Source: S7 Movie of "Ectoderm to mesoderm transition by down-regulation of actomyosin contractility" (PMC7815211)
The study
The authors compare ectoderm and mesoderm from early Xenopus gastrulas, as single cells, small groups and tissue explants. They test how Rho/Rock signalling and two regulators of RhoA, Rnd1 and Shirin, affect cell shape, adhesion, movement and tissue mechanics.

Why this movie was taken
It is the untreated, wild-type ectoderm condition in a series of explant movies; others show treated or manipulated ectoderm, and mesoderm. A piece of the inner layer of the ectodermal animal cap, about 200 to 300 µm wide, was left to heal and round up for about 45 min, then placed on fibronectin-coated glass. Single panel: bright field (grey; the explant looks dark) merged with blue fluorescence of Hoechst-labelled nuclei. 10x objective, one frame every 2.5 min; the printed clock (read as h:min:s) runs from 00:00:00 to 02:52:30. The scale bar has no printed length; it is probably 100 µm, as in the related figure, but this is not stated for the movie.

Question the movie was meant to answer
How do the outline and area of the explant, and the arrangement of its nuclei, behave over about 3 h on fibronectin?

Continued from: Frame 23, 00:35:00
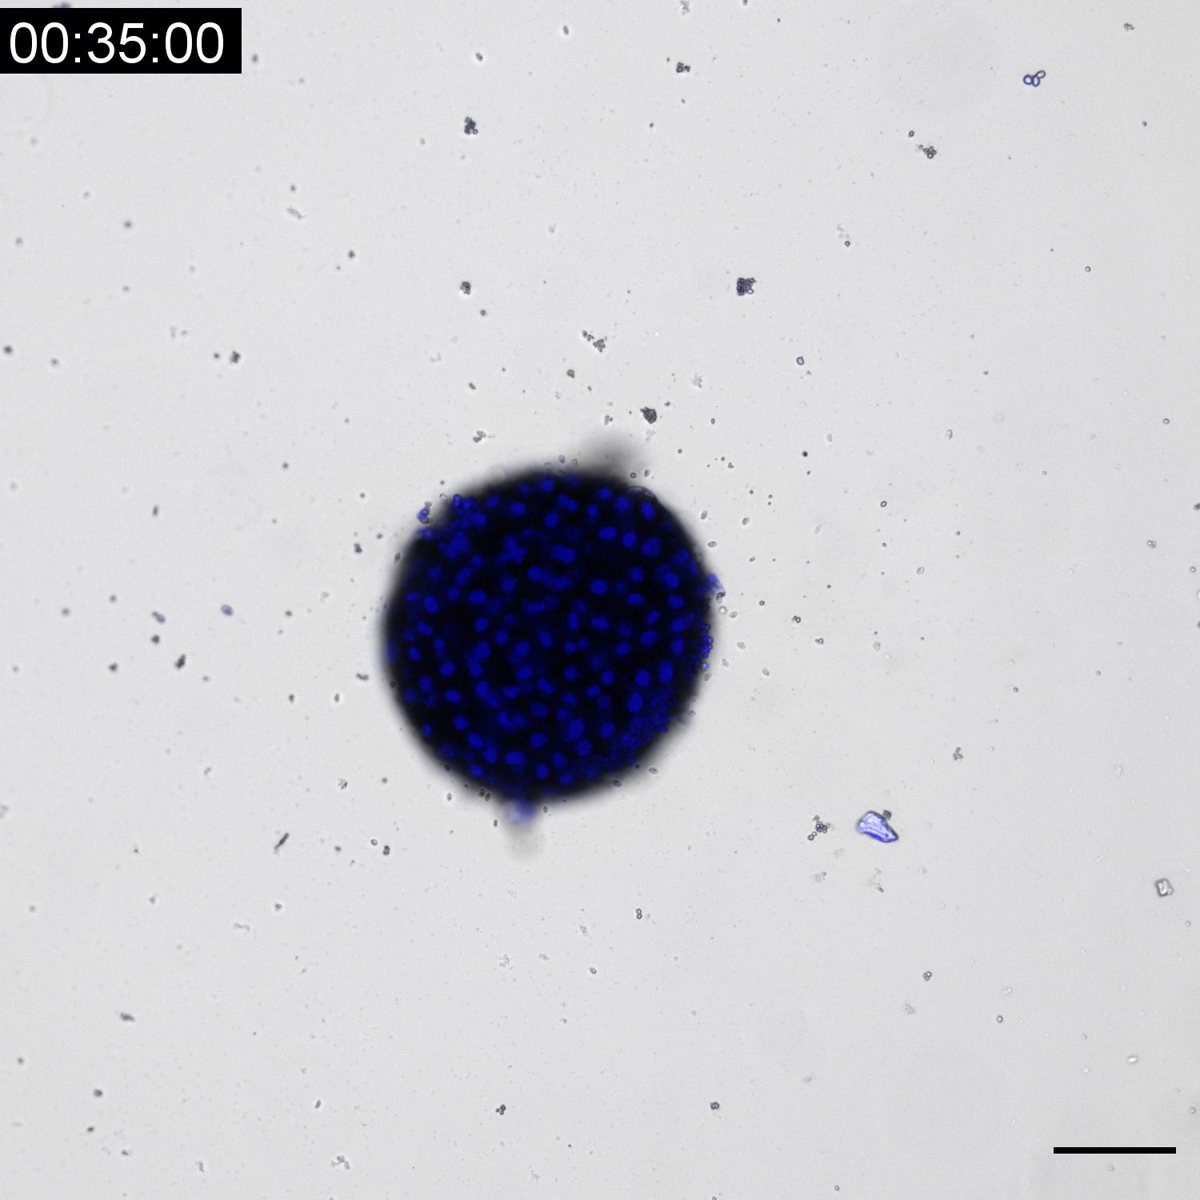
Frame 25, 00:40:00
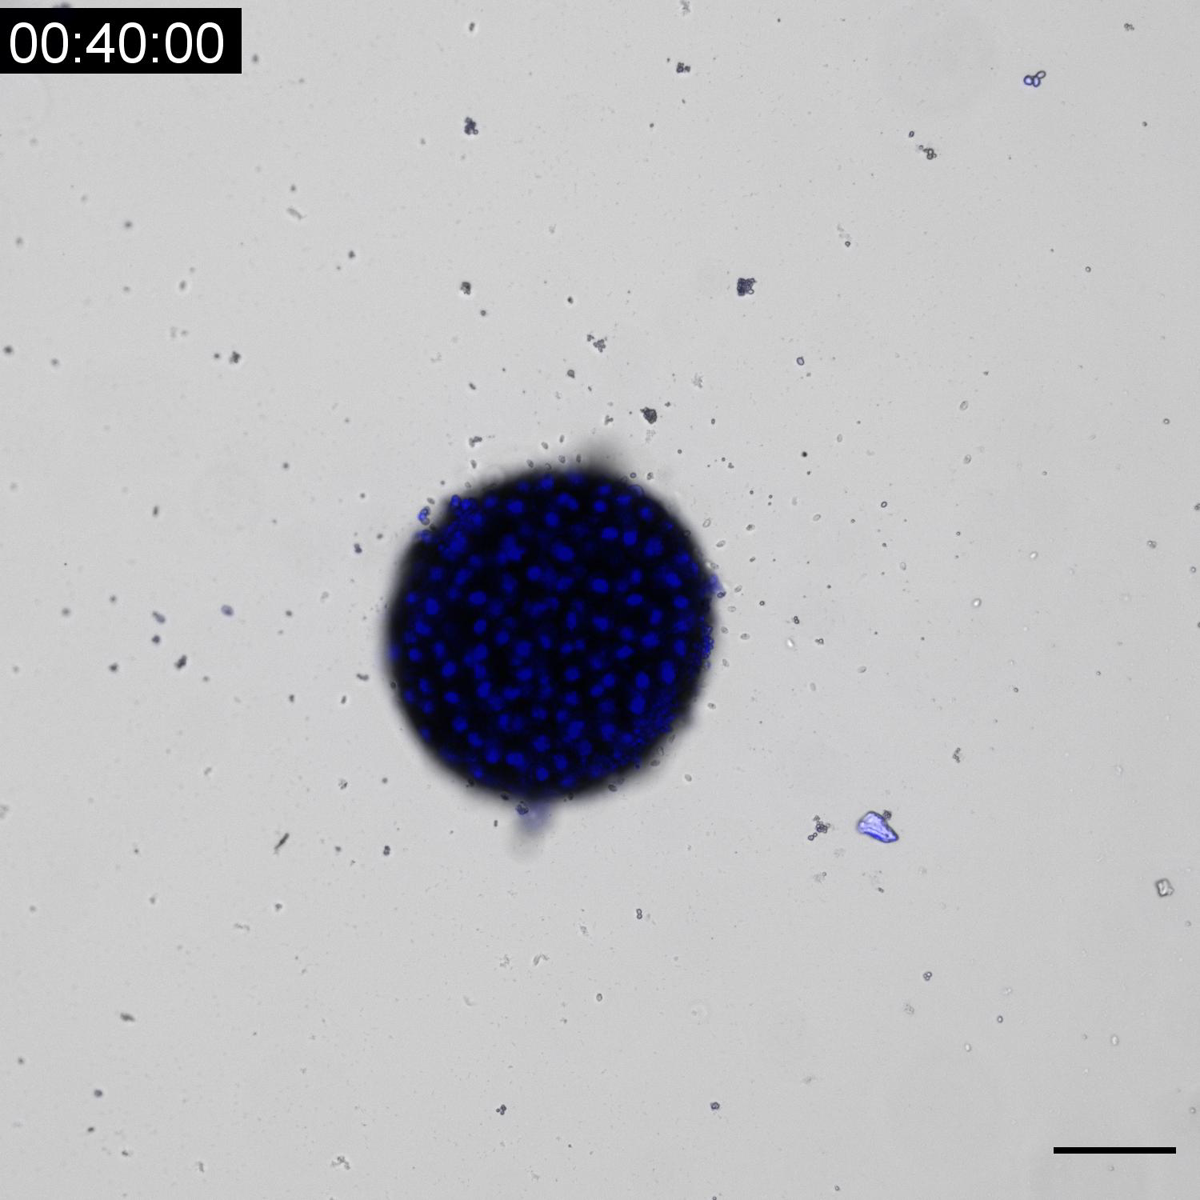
The ectoderm stays cohesive and nearly circular, with no detectable net change in area: its left flank draws in by a micrometre or two (if the bar is 100 µm) while the opposite margin holds its place, so the outline shifts slightly rather than compacting further. No cells advance onto the fibronectin at the visible margin.

The surface activity is confined mainly to the two bulges. The lower bulge's Hoechst-positive part moves stepwise about 10 µm along the margin and sits slightly farther out. The upper lump shifts slightly the other way and becomes less prominent, so its growth has not continued. Bulges this mobile are probably weakly attached surface cells or shed material, rather than cells pulling outward on integrin contacts, though their blur leaves extrusion and drifting debris unresolved.

Most Hoechst-labelled nuclei stay within about a nuclear diameter and keep their neighbours, but about four in five of the outer ones move outward again, by about 1 µm. This slow continuation supports gradual flattening of the base. The sharply seen layer does not rotate with the bulges, which argues against the whole explant turning.

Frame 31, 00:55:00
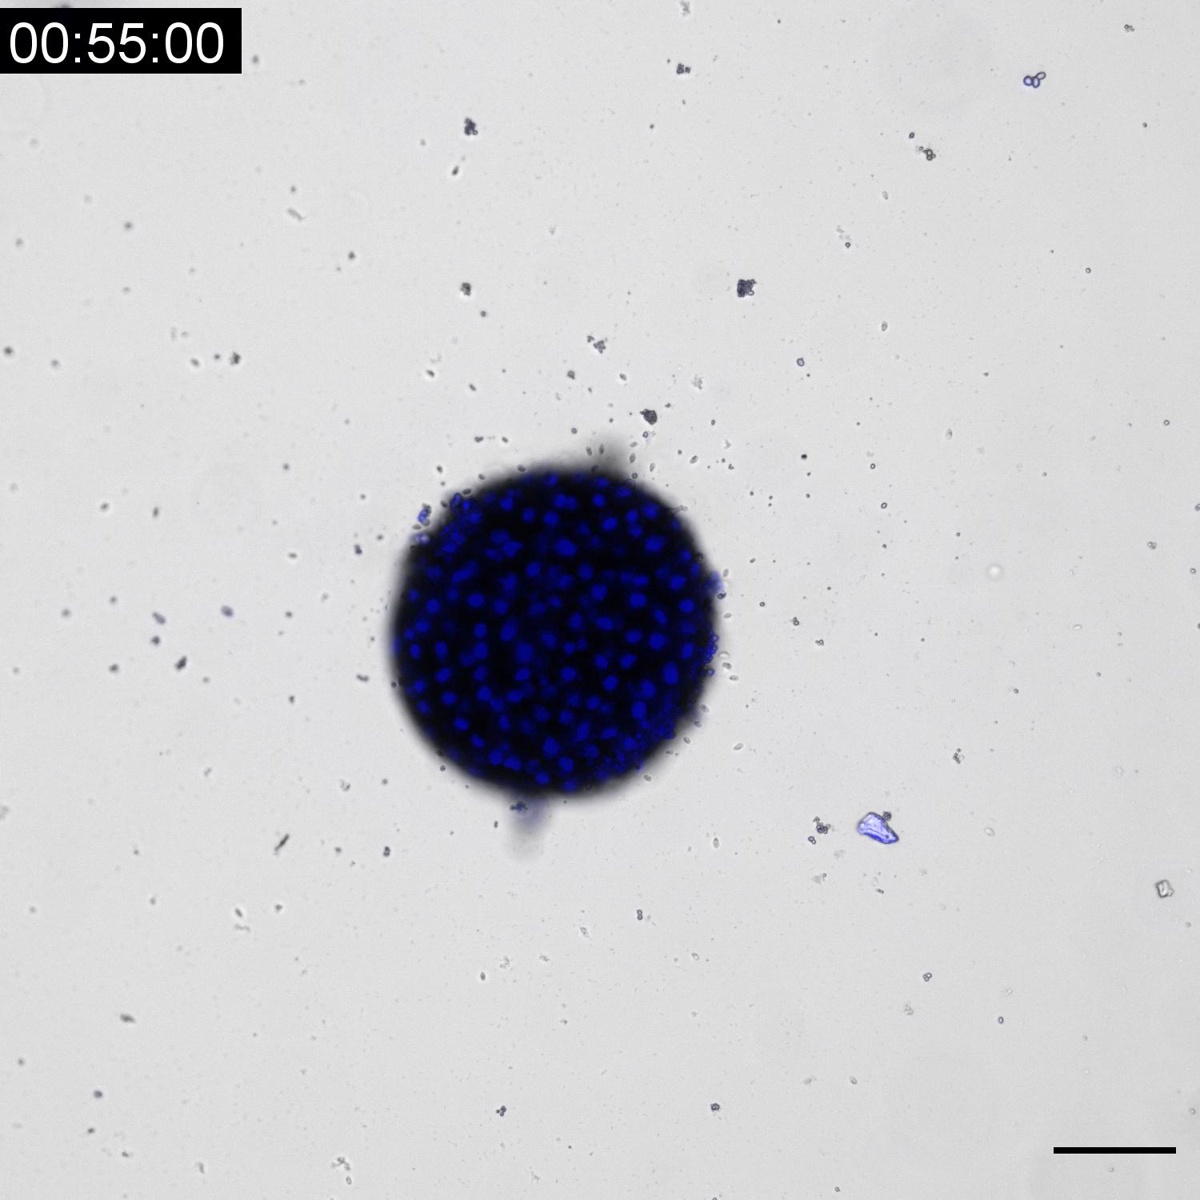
The ectoderm extends its first clear protrusion onto the fibronectin side of its margin: at 00:55:00 a small translucent, pointed flap projects from the upper shoulder farther from the lower bulge. Its thin, yolk-free form suits an actin-driven lamella, although loosened membrane is possible. The rest of the outline remains compact and nearly circular, with about 1% less area than at 00:40:00, so cortical tension and cadherin adhesion still hold the visible mass together.

Beneath this steady outline, over 90% of the outer Hoechst-labelled nuclei in focus move away from the centre, by about 3 µm (if the bar is 100 µm). The base therefore probably keeps flattening. The outline itself shifts about 4 µm toward the active shoulder, while the in-focus nuclei as a group shift only 1 to 2 µm, as if the upper mass leans over a better anchored base.

The upper lump slides about 10 µm along the margin and becomes narrower and darker. The lower bulge persists, its Hoechst-positive part still against the explant, so neither is pulled back in nor released. The outermost Hoechst specks beside the upper flank hold position relative to the glass, so these at least are not carried by the explant.

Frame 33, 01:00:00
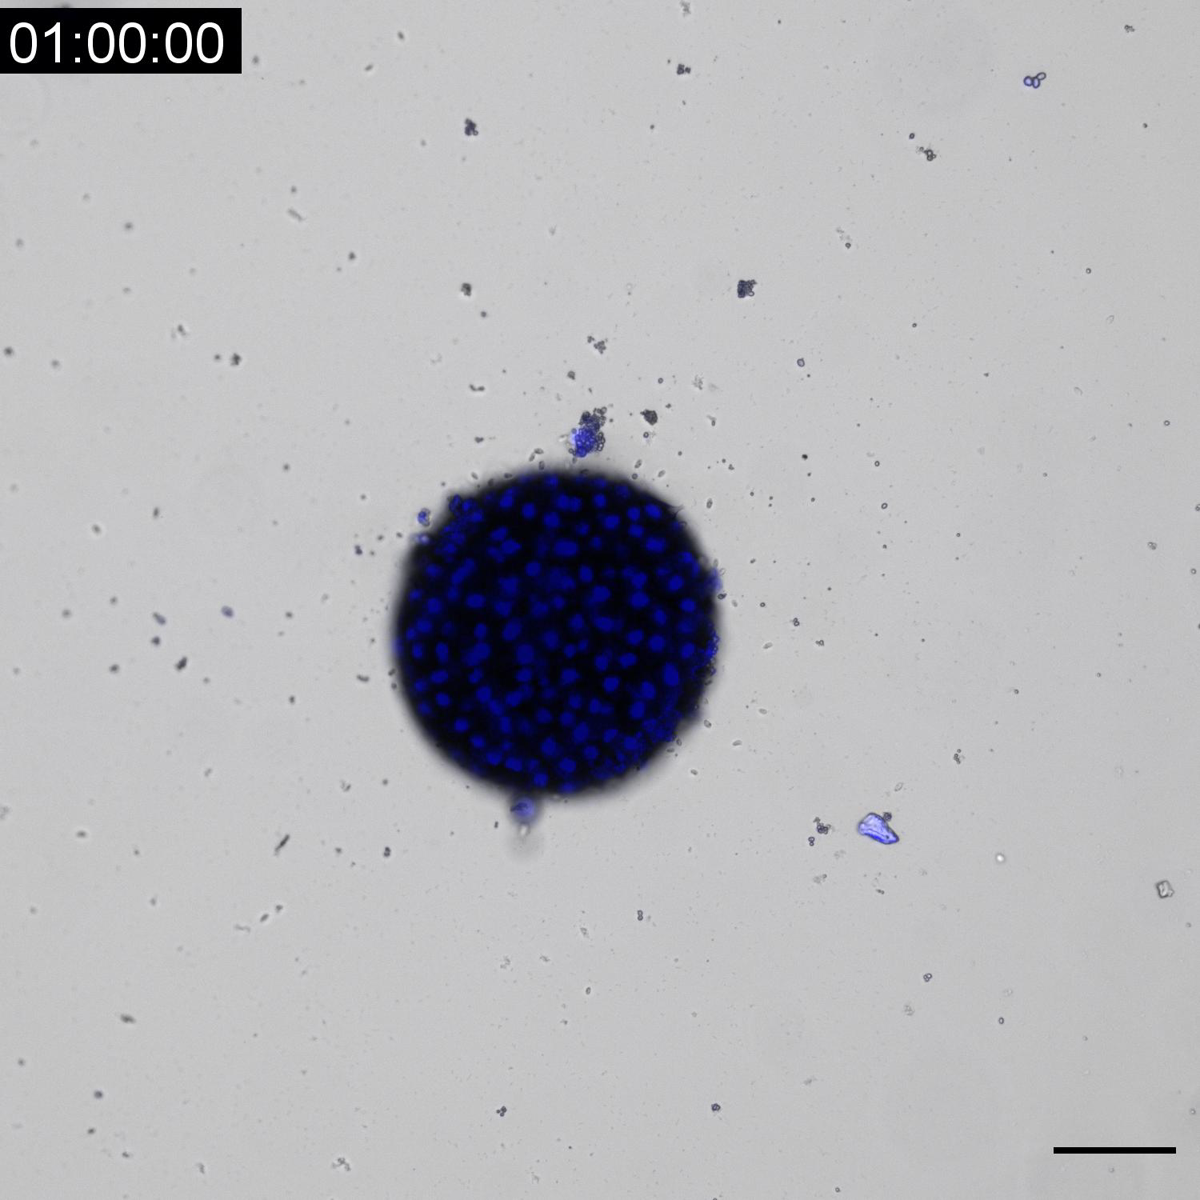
The ectoderm probably sheds the loose material on its upper margin while the cohesive mass stays intact. Between 00:57:30 and 01:00:00 the blurred lump disappears and a sharply focused, granular cluster about 30 to 40 µm long (if the bar is 100 µm) appears just outside the margin. The simplest reading is that the lump dropped from higher on the curved surface onto the glass. Its clumped granules, part of them Hoechst-positive, look more like the remains of a broken, yolk-filled cell than an intact emigrating one. Debris arriving independently is possible, and some loose particles shift too, so fluid movement may have helped.

The lower bulge stays attached, but its Hoechst-positive part is sharper and rounder, as if it too were settling toward the focal plane.

The translucent flap at the shoulder persists and changes shape, which favours a living lamella over a passing particle. Elsewhere the margin remains smooth and nearly circular. The projected area falls by about 1%, probably in part because the lump has gone, and the outward movement of the nuclei nearly pauses. Losing this material without opening a gap suggests that it was never well integrated by cadherin adhesion.

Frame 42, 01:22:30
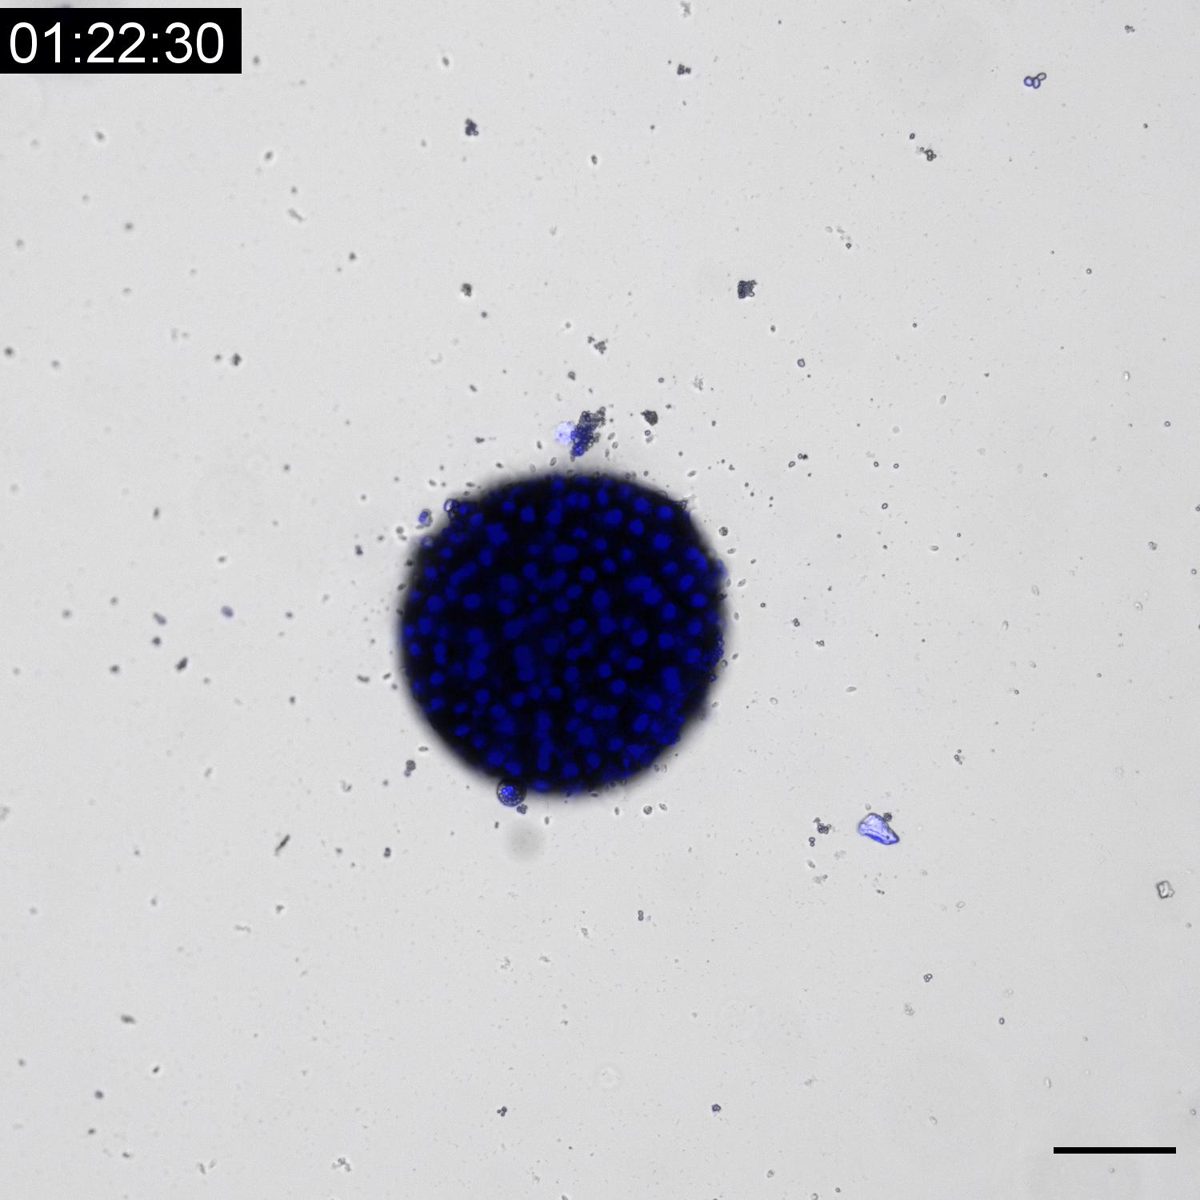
The ectoderm keeps a compact outline while one shoulder stays protrusive and its base continues to flatten. The translucent flap at the upper shoulder becomes a ragged sheet reaching roughly 10 to 15 µm beyond the rim (if the bar is 100 µm), and granules gather at its base by 01:20:00. Lamellipodia of these yolk-rich cells are known to be thin and free of yolk granules (PMC2871791), so the clear sheet is probably a lamella probing the fibronectin, with granular cytoplasm behind it.

The outer Hoechst-labelled nuclei move outward by about 3 to 4 µm, although the outlined area still falls by about 1%. The outline also shifts about 6 µm sideways, toward the protrusive shoulder, at a steady rate. The in-focus nuclei as a group shift only about 2 µm, which suggests that the upper mass leans over an anchored base rather than that the explant slides.

By 01:05:00 the lower bulge has sharpened into a round, granular sphere about 25 µm across, with Hoechst signal inside. It is probably a whole, loosely attached cell that rolled down the curved flank. It then rocks to and fro by up to about 10 µm but stays at the margin, without flattening or extending protrusions. It may be dying or adhering only weakly.

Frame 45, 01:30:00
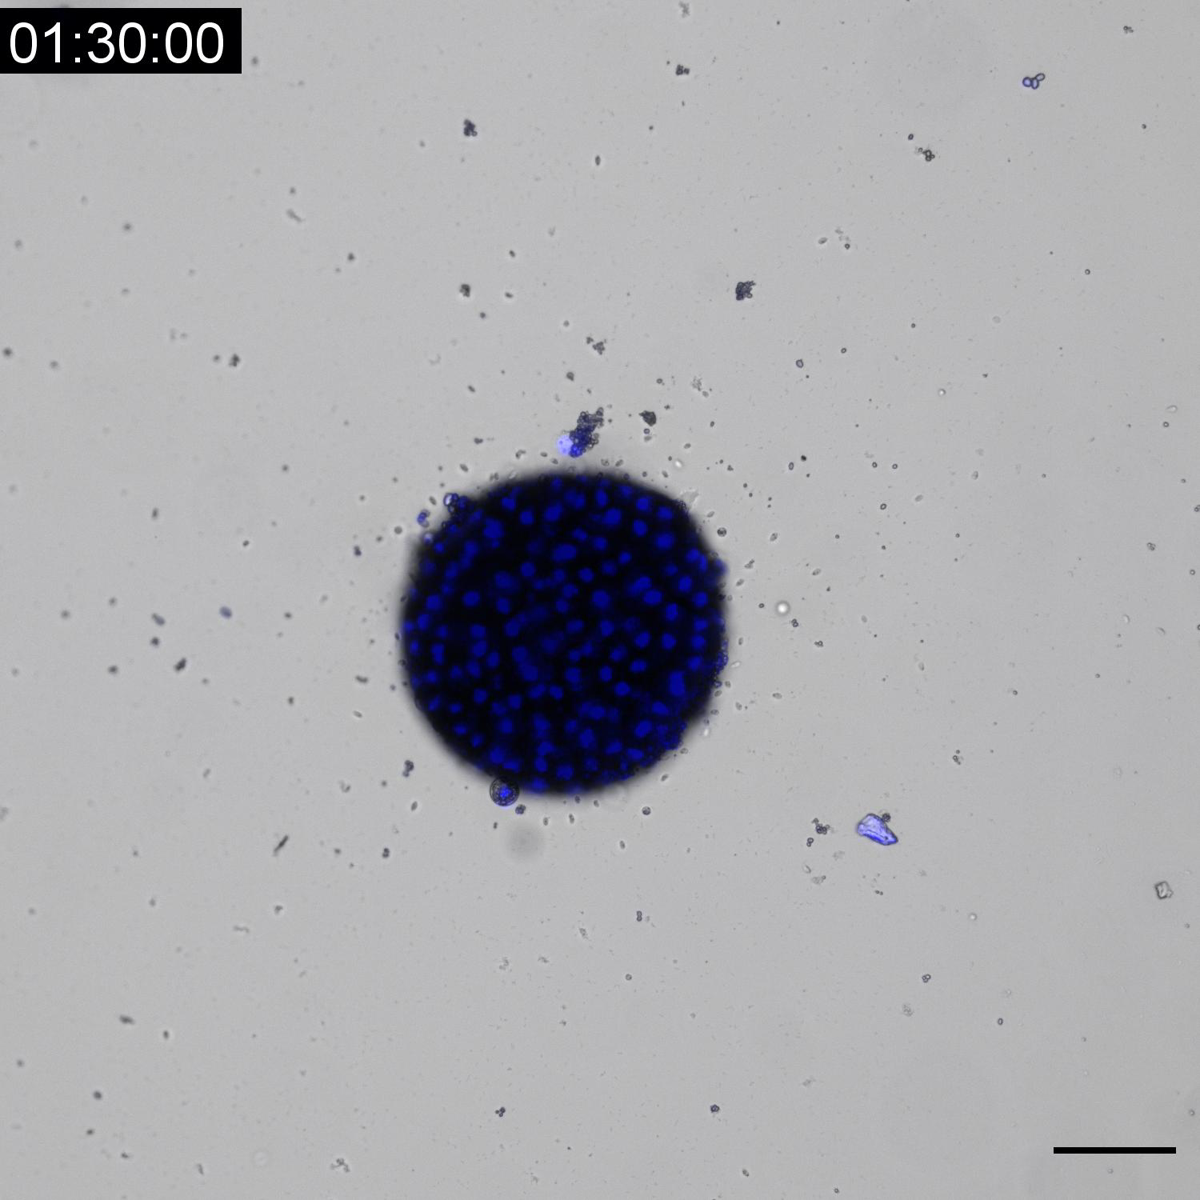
The ectoderm keeps its size over these 7.5 min while the shoulder farther from the sphere goes on remodelling its protrusion. The translucent sheet there narrows to a point, then broadens again by 01:30:00, with granular cytoplasm at its base, as expected of a lamella that grips fibronectin only briefly. Elsewhere the outline is nearly circular, though a short, flatter stretch runs from this shoulder to a bump with diffuse Hoechst signal on the flank below. Apart from this site, a steady outline after 90 min still fits a tissue near the balance of cortical tension and cadherin adhesion.

The outline creeps about 2 µm farther toward the protrusive side (if the bar is 100 µm), at much the same rate as before. About 70% of the outer Hoechst-labelled nuclei move outward, by 1 to 2 µm, so the slow flow in the base continues beneath the constant outline.

The small sphere at the lower margin slips about 5 µm along the tissue and remains round, so it still neither spreads nor integrates.

Outside the upper margin, a diffuse Hoechst-positive body swings around the granular cluster, ending several micrometres nearer the explant. This unsteady movement suggests loosely tethered material, perhaps DNA from a broken cell, rather than directed migration.

